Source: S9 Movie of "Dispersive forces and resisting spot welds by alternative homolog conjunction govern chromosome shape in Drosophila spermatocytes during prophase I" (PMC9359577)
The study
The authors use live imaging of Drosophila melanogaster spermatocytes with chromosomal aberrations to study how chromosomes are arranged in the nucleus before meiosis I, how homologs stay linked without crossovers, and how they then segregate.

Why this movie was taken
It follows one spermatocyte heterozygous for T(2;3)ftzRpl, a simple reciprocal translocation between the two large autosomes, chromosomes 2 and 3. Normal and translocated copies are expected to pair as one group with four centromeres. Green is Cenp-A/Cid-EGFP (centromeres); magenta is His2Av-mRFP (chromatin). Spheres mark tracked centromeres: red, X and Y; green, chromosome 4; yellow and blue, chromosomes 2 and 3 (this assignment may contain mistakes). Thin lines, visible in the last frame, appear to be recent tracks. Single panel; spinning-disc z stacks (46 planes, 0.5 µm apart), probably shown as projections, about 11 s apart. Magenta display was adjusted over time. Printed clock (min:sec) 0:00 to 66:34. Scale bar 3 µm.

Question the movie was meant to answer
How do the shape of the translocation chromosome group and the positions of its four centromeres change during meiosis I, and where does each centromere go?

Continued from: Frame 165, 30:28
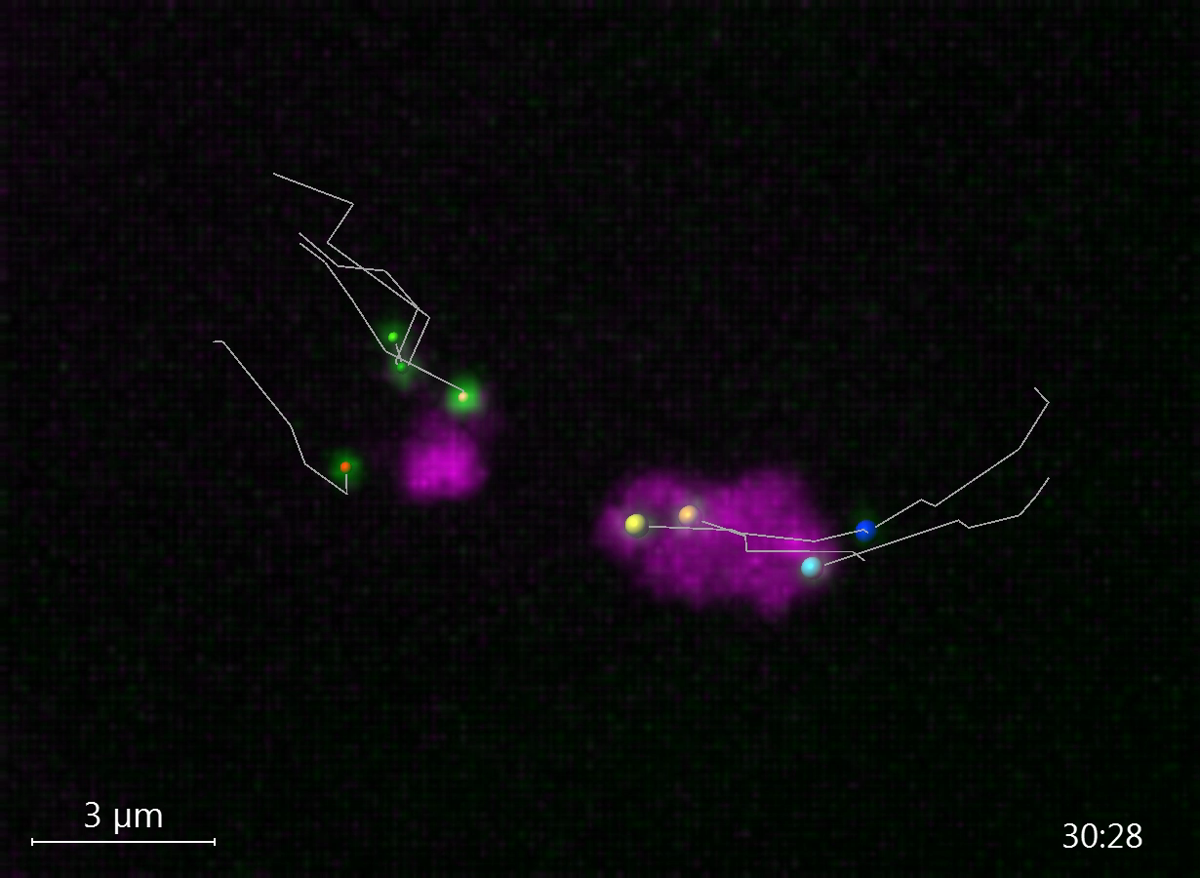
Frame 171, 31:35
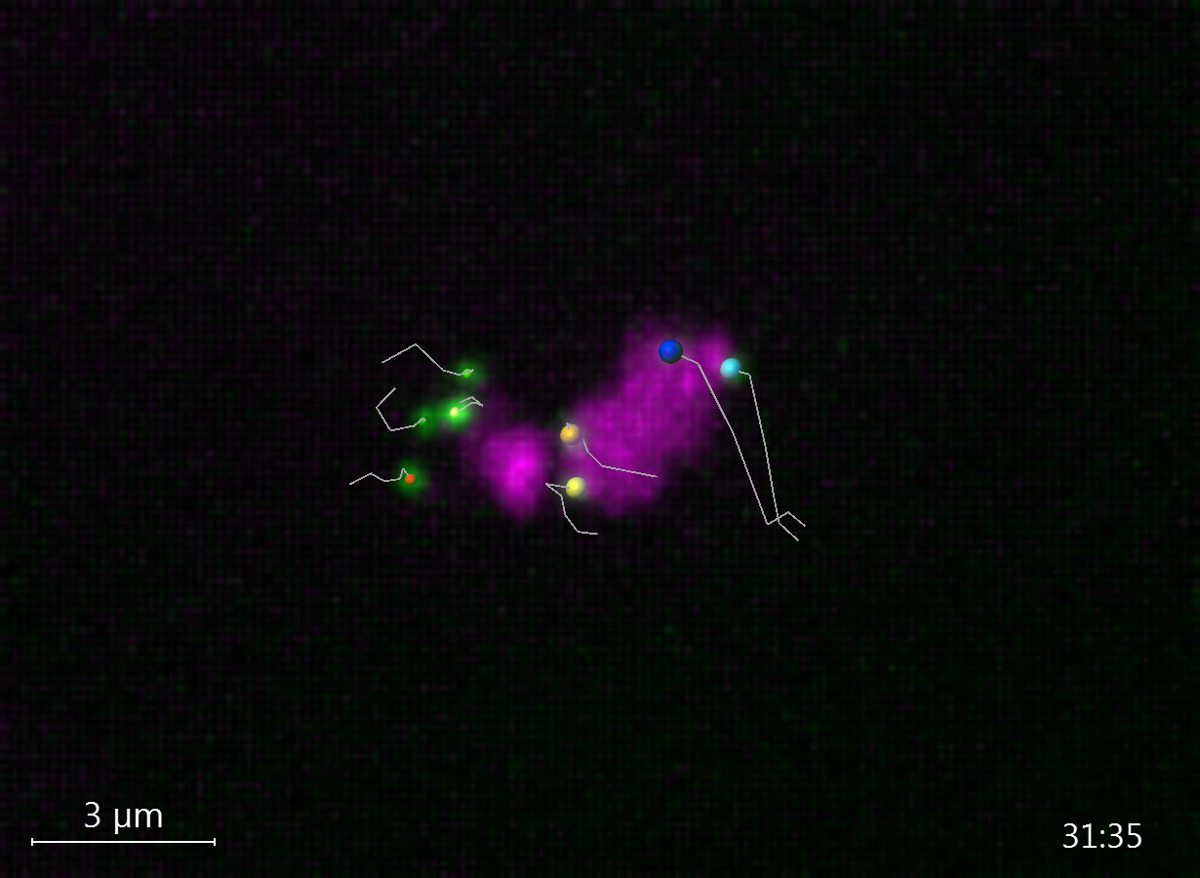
The quadrivalent is completing its approach to X–Y and pivoting as it does so, while its four centromeres keep the same bipolar arrangement. The leading pair of centromeres moves on more slowly than before, and the trailing pair follows in the same general direction until 31:01. The trailing pair then swings sideways together by 2–3 µm in 22 s, turning the group by about 45° in projection by the end and drawing the broad His2Av mass into a slimmer, slanted body. The swing probably reflects a lateral pull on those kinetochores, or a turn of the spindle itself (unlabelled).

The pairs stay about 3 µm apart during the swing and end near 2.7 µm, as linkage would allow. No centromere changes sides, so the adjacent-2-like orientation persists if the assignments are right.

X–Y chromatin now abuts the quadrivalent, probably near a shared equator. Its two centromeres close from about 2.1 to 1.3 µm after 31:01, both on the side away from the quadrivalent, so stable bipolar X–Y attachment is doubtful, though depth could hide some separation. The fourth-chromosome centromeres part to about 1 µm.

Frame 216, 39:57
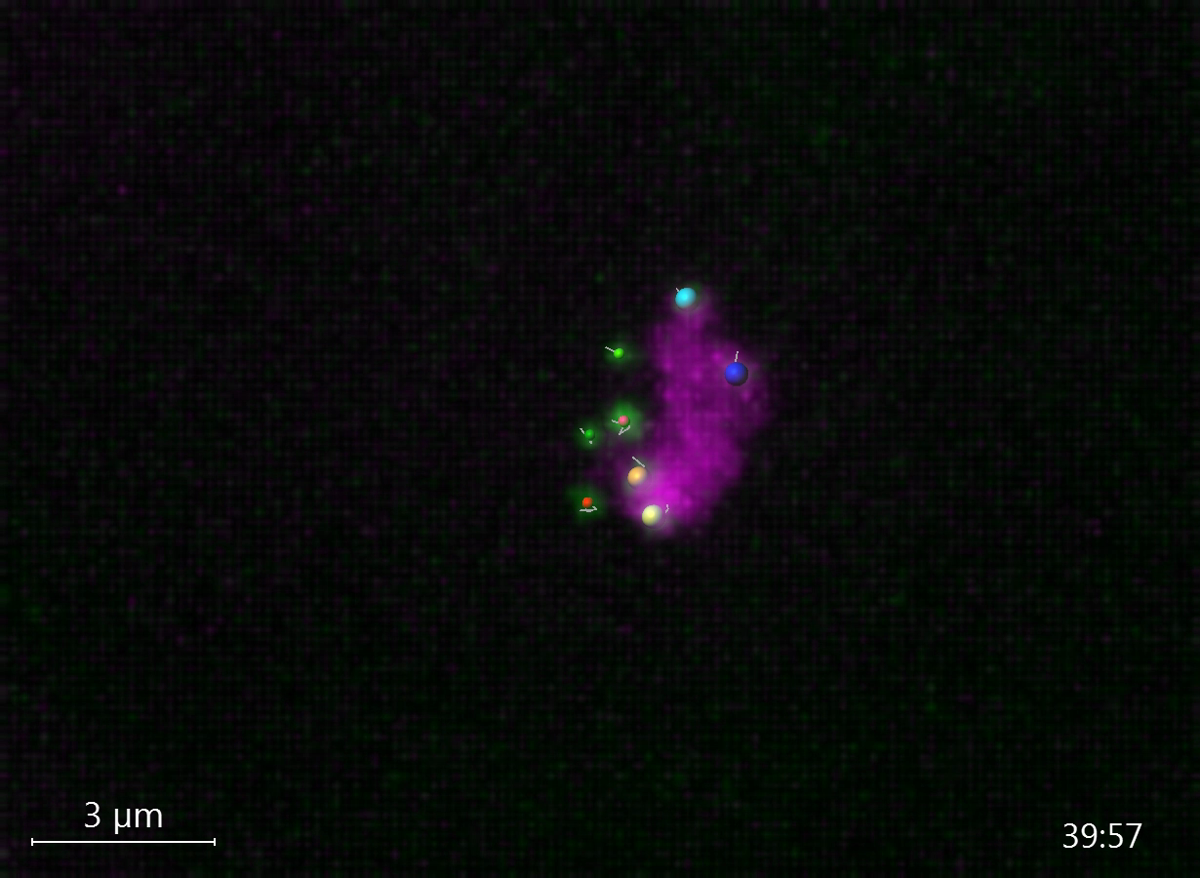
All the chromosome groups now appear to be under bipolar pull along one shared spindle axis and are lining up at its equator, as in late prometaphase. The quadrivalent turns about 30° more by 33:04, then largely holds its direction. X and Y centromeres spread from 1.3 to about 2.4 µm in projection by 34:22, on opposite sides of their chromatin, and the fourth-chromosome centromeres reach about 2 µm, both roughly parallel to the quadrivalent. My earlier doubt about X–Y bipolar attachment therefore weakens, although its separation falls back to 1.5 µm.

X–Y first sits off toward one pole, its centromeres about 3.4 µm from the quadrivalent's middle along the axis at 35:40. That offset falls to about 1.2 µm, and by 39:57 the chromatin bodies overlap in projection. X–Y therefore joins the others late and still lies slightly toward one pole.

The quadrivalent's opposing pairs slowly part from about 2.4 to 2.9 µm, without anaphase, so conjunction probably holds. One centromere at first lags its partner by almost 1.8 µm along the axis, then makes up more than half of that, to about 0.8 µm, while crossing the chromatin's width. Pull on these two kinetochores was perhaps unequal and is evening out, but no centromere changes ends.

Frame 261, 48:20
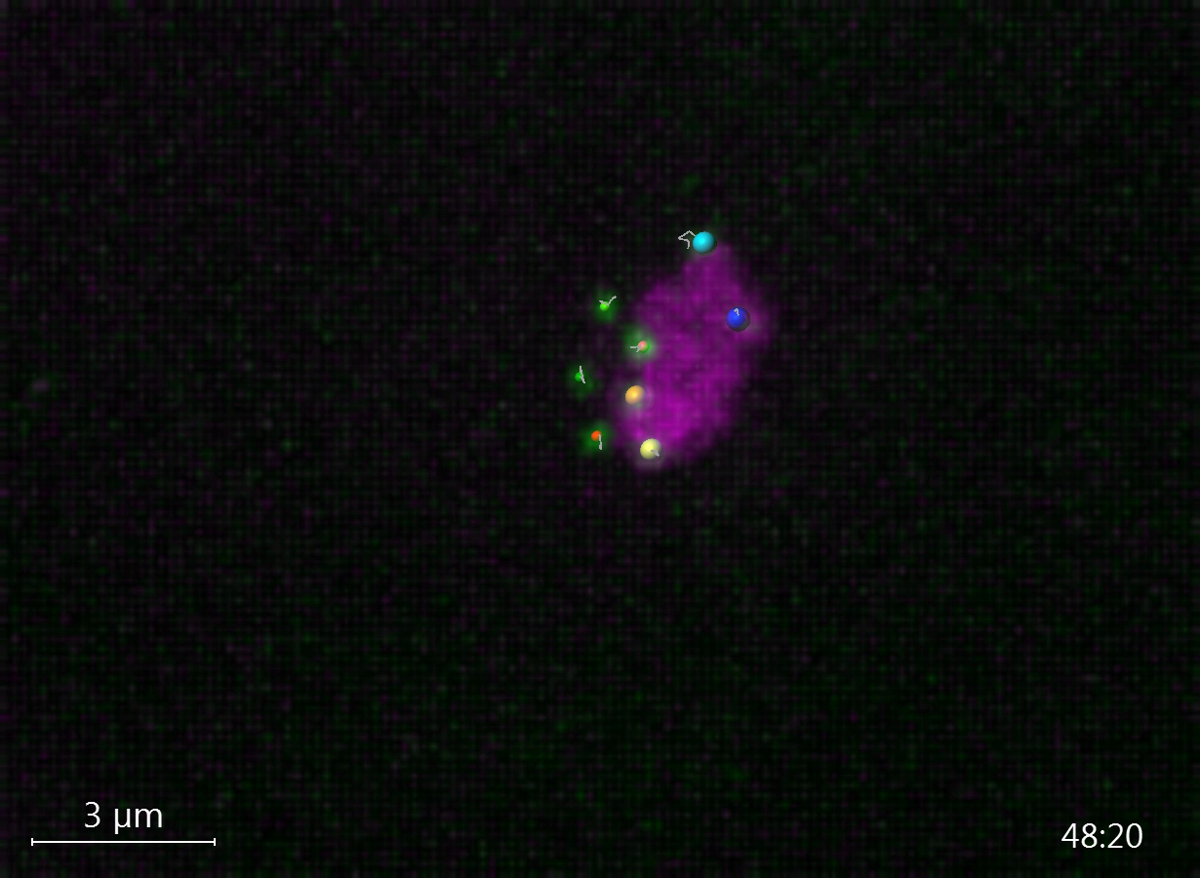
The spermatocyte appears to have settled into a metaphase I hold: all chromosome groups remain bioriented and the spindle pull is balanced. In the quadrivalent, the same two centromere pairs stay at opposite ends, about 2.7–3.0 µm apart in projection, with no lasting stretch or exchange of sides in over eight minutes. Conjunction therefore probably still resists the pull. In other work, separase cleaves the linker UNO at anaphase I, and nothing here suggests that this has begun. The adjacent-2-like arrangement persists if the assignments are right, so this orientation is evidently mechanically stable despite predicting unbalanced gametes.

X and Y stay about 1.5–1.7 µm apart, and the fourth-chromosome centromeres remain separated along roughly the same axis. Between 41:15 and 42:45 all eight centromeres shift together by about half a micrometre, implying movement of the whole spindle or cell rather than segregation.

The combined His2Av mass becomes a broader, more even oval, probably through arm packing and overlapping of neighbouring chromosomes, though rotation in depth could contribute.

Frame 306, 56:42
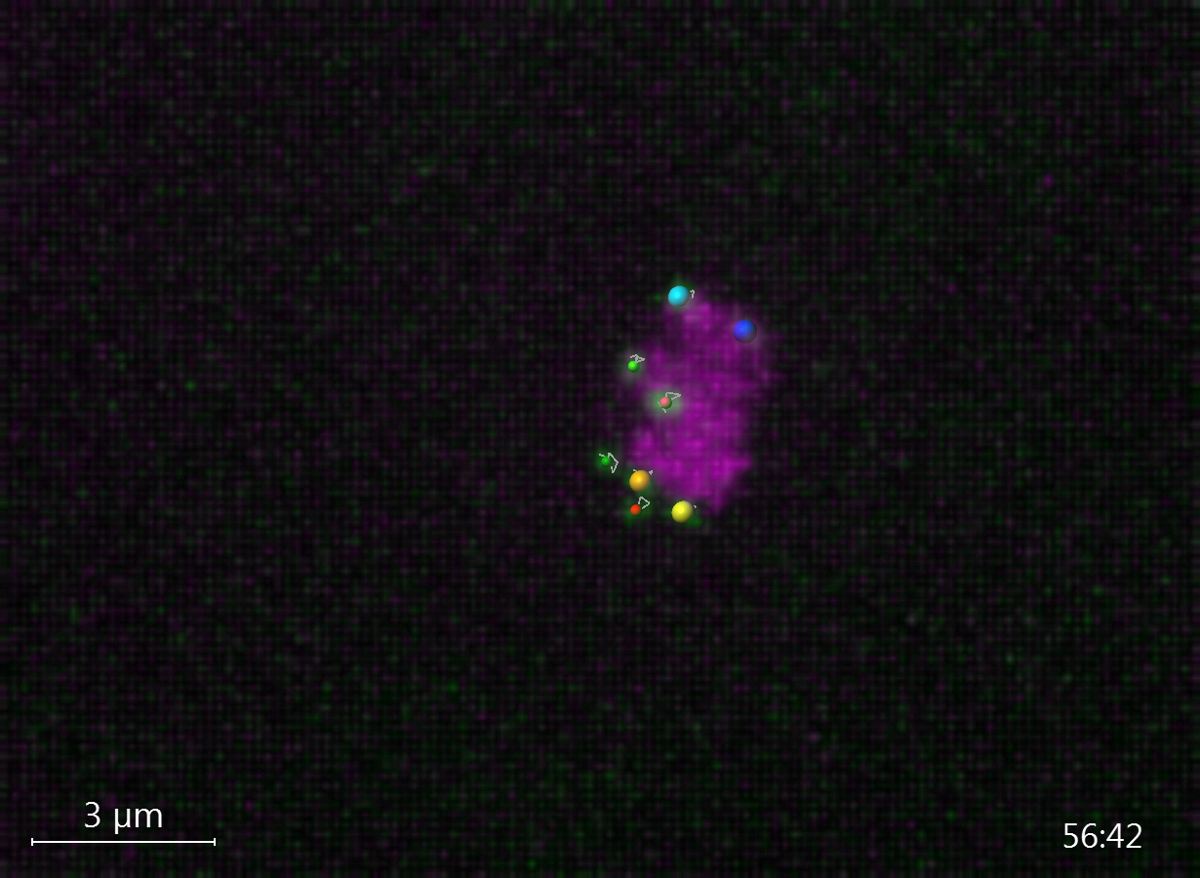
The spermatocyte is still in metaphase I, but the pull on the quadrivalent has become more even. One centromere trailed its poleward partner by about 0.8 µm along the spindle axis. It halves that lag to about 0.4 µm between 52:25 and 53:55 and is within 0.3 µm by 56:42, while the opposite pair evens out more gradually. Partner kinetochores now probably share the load better, although rotation around the spindle axis could produce some of this.

The opposing pairs part unevenly from about 2.6 to 3.1 µm in projection, reaching that distance by about 54:00 and dipping to 2.8 µm at 55:24, so this is not the sustained separation of anaphase. Conjunction probably still holds, and no centromere changes ends. The fourth-chromosome centromeres also spread, from about 1.2 to 1.6 µm, while X and Y fluctuate between 1.6 and 1.9 µm. Rising tension or a tilting spindle could explain this.

Just before 52:25 all eight centromeres shift together, and by 56:42 the quadrivalent and X–Y axes have both turned 12–14°, probably as the whole spindle moved.

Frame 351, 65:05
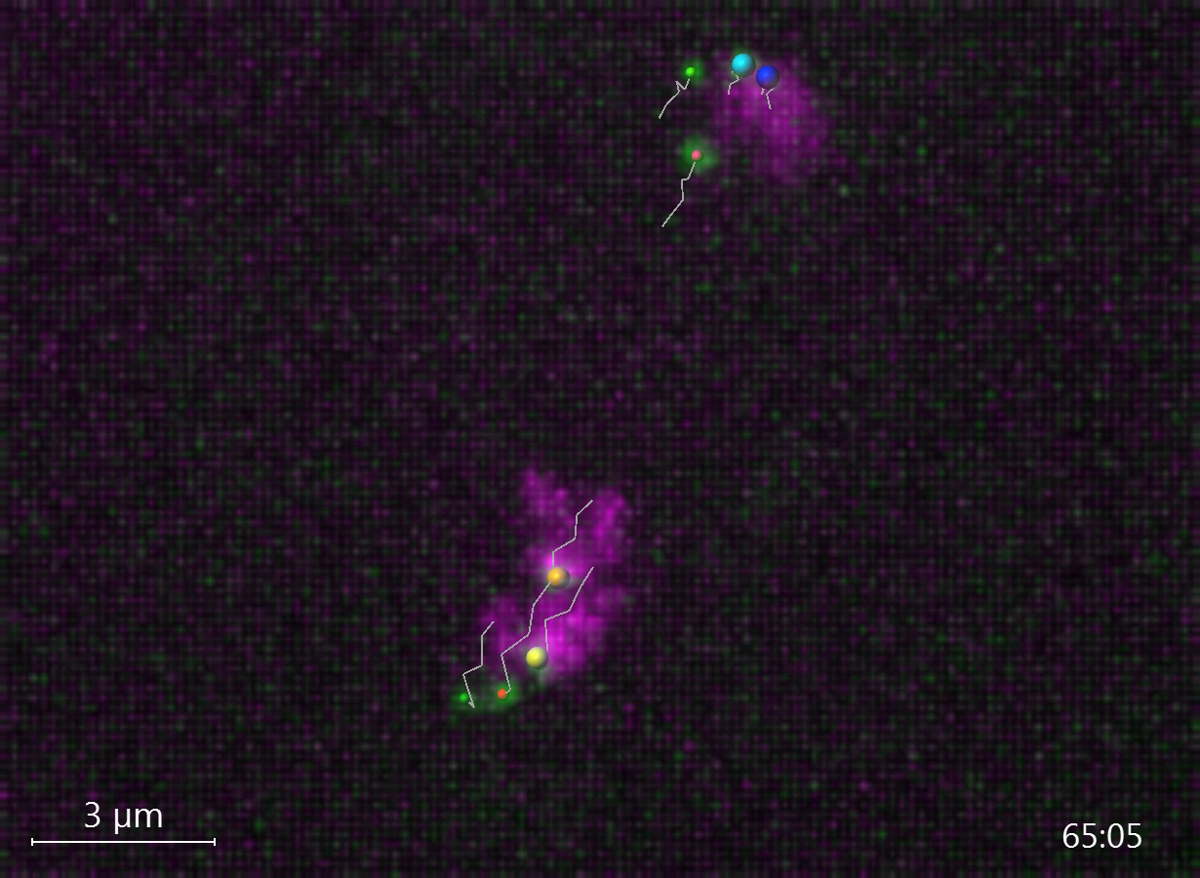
The spermatocyte has entered anaphase I: the links holding homologs together have given way, and every group starts to segregate almost synchronously. The quadrivalent's opposing pairs stay about 3 µm apart until about 61:30, then reach about 4 µm at 62:17, 6.3 µm at 63:35 and over 9 µm at 65:05 in projection. X and Y separate one to each side, as do the fourth-chromosome centromeres, which part slightly ahead. This simultaneous, irreversible release fits separase-dependent loss of conjunction, with UNO the known target.

The autosomal centromeres segregate two to two, in the same pairs opposed since 23:13. If the assignments are right, the adjacent-2-like orientation was never corrected, predicting unbalanced gametes; evidently it did not prevent anaphase.

His2Av thins between the groups at 62:17 and a clear gap follows, so no lasting bridge is evident. One autosomal pair converges to about 0.5 µm, probably near its pole. The sex-chromosome centromere bound for that pole starts near the equator and is left behind, trailing the pair by about 2.4 µm along the axis at 63:13–64:19 before gaining on it; X–Y had been aligned off-centre toward the other pole. At the other pole, one autosomal centromere lags its partner by about 1.3 µm, with chromosome arms trailing equatorward. The fainter His2Av at the first pole may reflect depth rather than less chromatin.

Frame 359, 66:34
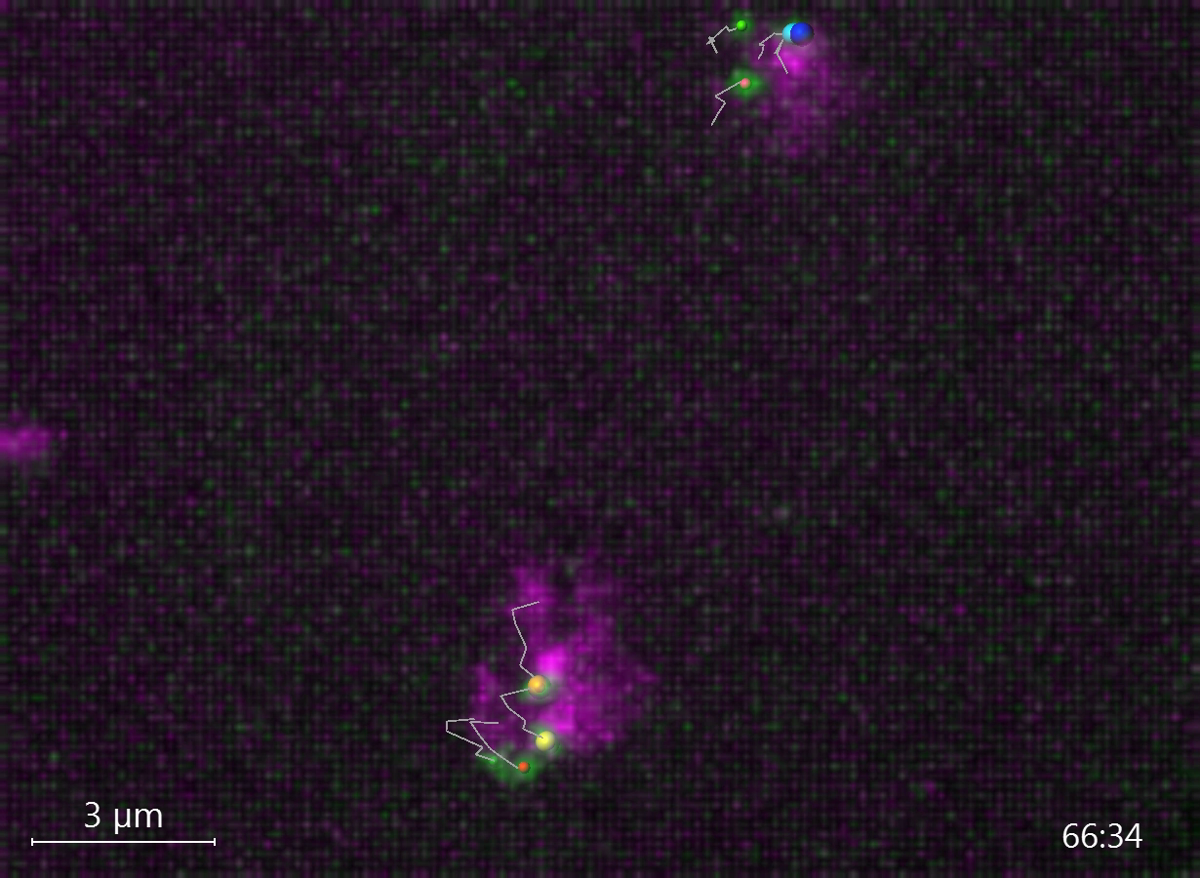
The spermatocyte is in late anaphase I, with each chromosome set being drawn together near its pole. The opposing autosomal pairs move from over 9 to about 12 µm apart in projection, slightly more slowly than before. Spindle elongation and poleward kinetochore movement probably both contribute, but cannot be separated without labelled microtubules.

One autosomal pair converges to within about 0.2 µm in projection, and the trailing sex-chromosome centromere at that pole closes from about 1.7 to 1.1 µm behind it. In the other autosomal pair, the laggard keeps its distance until about 66:00, then closes from 1.4 to 0.9 µm, while its trailing arms shorten into a more compact mass. Both lags are therefore more like delayed travel than lasting linkage, and the spindle midzone stays free of visible His2Av bridges.

Each pole receives two large-autosome centromeres, one sex-chromosome centromere and one fourth: numerically equal segregation. If the assignments are right, centromeres 2 and 3 went to opposite poles, an adjacent-2 outcome predicting unbalanced gametes; the close track approach at 22:28 leaves that identity uncertain. Decondensation and cytokinesis are not seen.

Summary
In Drosophila male meiosis, conjunction proteins rather than crossovers hold homologs together, so spindle tension can build until the links are released. In this spermatocyte, the four large-autosome centromeres share one territory, distant from X–Y, in late prophase (0:00). The presumed quadrivalent condenses, with reversible centromere wandering. Nucleoplasmic His2Av starts to fade at about 19 min and is nearly gone by 23 min, as expected when the nuclear envelope becomes permeable. The two pairs of autosomal centromeres that lay together in prophase change places and face each other by 23:13, probably through microtubule capture, although a turn of the whole group may contribute. The chromatin stretches into a rod, and at 29:43–30:28 the quadrivalent and X–Y rush toward each other. By about 34–40 min all groups lie along one shared axis, with X–Y joining last. A long metaphase hold follows, with opposing autosomal pairs roughly 3 µm apart until about 61:30. Linkage then gives way nearly synchronously, fitting separase-dependent loss of conjunction, and the sets reach about 12 µm apart by 66:34. Microtubules and conjunction proteins were unlabelled, so their roles are inferred.

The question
The translocation group changes from a broad territory (0:00) to a clumpy mass (20:26), a bipolar rod (23:13–30:28), then a compact oval sharing the equator with X–Y (48:20), before splitting in two (62:17–66:34). Its centromeres segregate two to two, in pairs that already lay together in prophase and opposed each other from 23:13. X, Y and the fourth-chromosome centromeres separate one to each pole.

The movie answers clearly for shape, positions and two-to-two segregation, but only partly for identity. Taken at face value, both centromeres of each chromosome type went to the same pole, an adjacent-2 outcome predicting unbalanced gametes. The admitted labelling uncertainty and a close track encounter at 22:28 prevent certainty.

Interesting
1. The opposed arrangement formed within about 90 s and was never exchanged before anaphase. Linked kinetochores may be stabilised by tension whichever partners face each pole. I am confident of the persistence, less so of the adjacent-2 identity. Another cell of this genotype in the same study segregated its quadrivalent three to one, so the outcome is not fixed. Chromosome-specific centromere labels, in many cells, would show whether alternate orientations are equally stable.

2. The quadrivalent's pairs opposed each other within about 4 min of the first nucleoplasmic fading, at the early end of when kinetochores normally first engage microtubules (about 5 min, PMC5957430). It then stayed some 11 µm from X–Y for over six minutes before both travelled about 3.5 µm in 45 s. Biorientation and gathering at the equator may be separate steps, or the spindle may have been reorganising. The movement is clear but its cause is not. Imaging labelled tubulin and centrosomes, and perturbing kinetochore or chromokinesin motors, could separate these.

3. In anaphase, one autosomal centromere lagged its partner by about 1.3 µm and a sex-chromosome centromere trailed by about 2.4 µm at the opposite pole; both then partly caught up. X–Y had been aligned off-centre, so its laggard had farther to go. Weaker or merotelic attachment, or drag from long arms or late-released linkage, could also explain the lags. Confidence is good for the lags and low for the mechanism. Labelled microtubules with UNO or MNM, and comparison with normal bivalents, would test this.

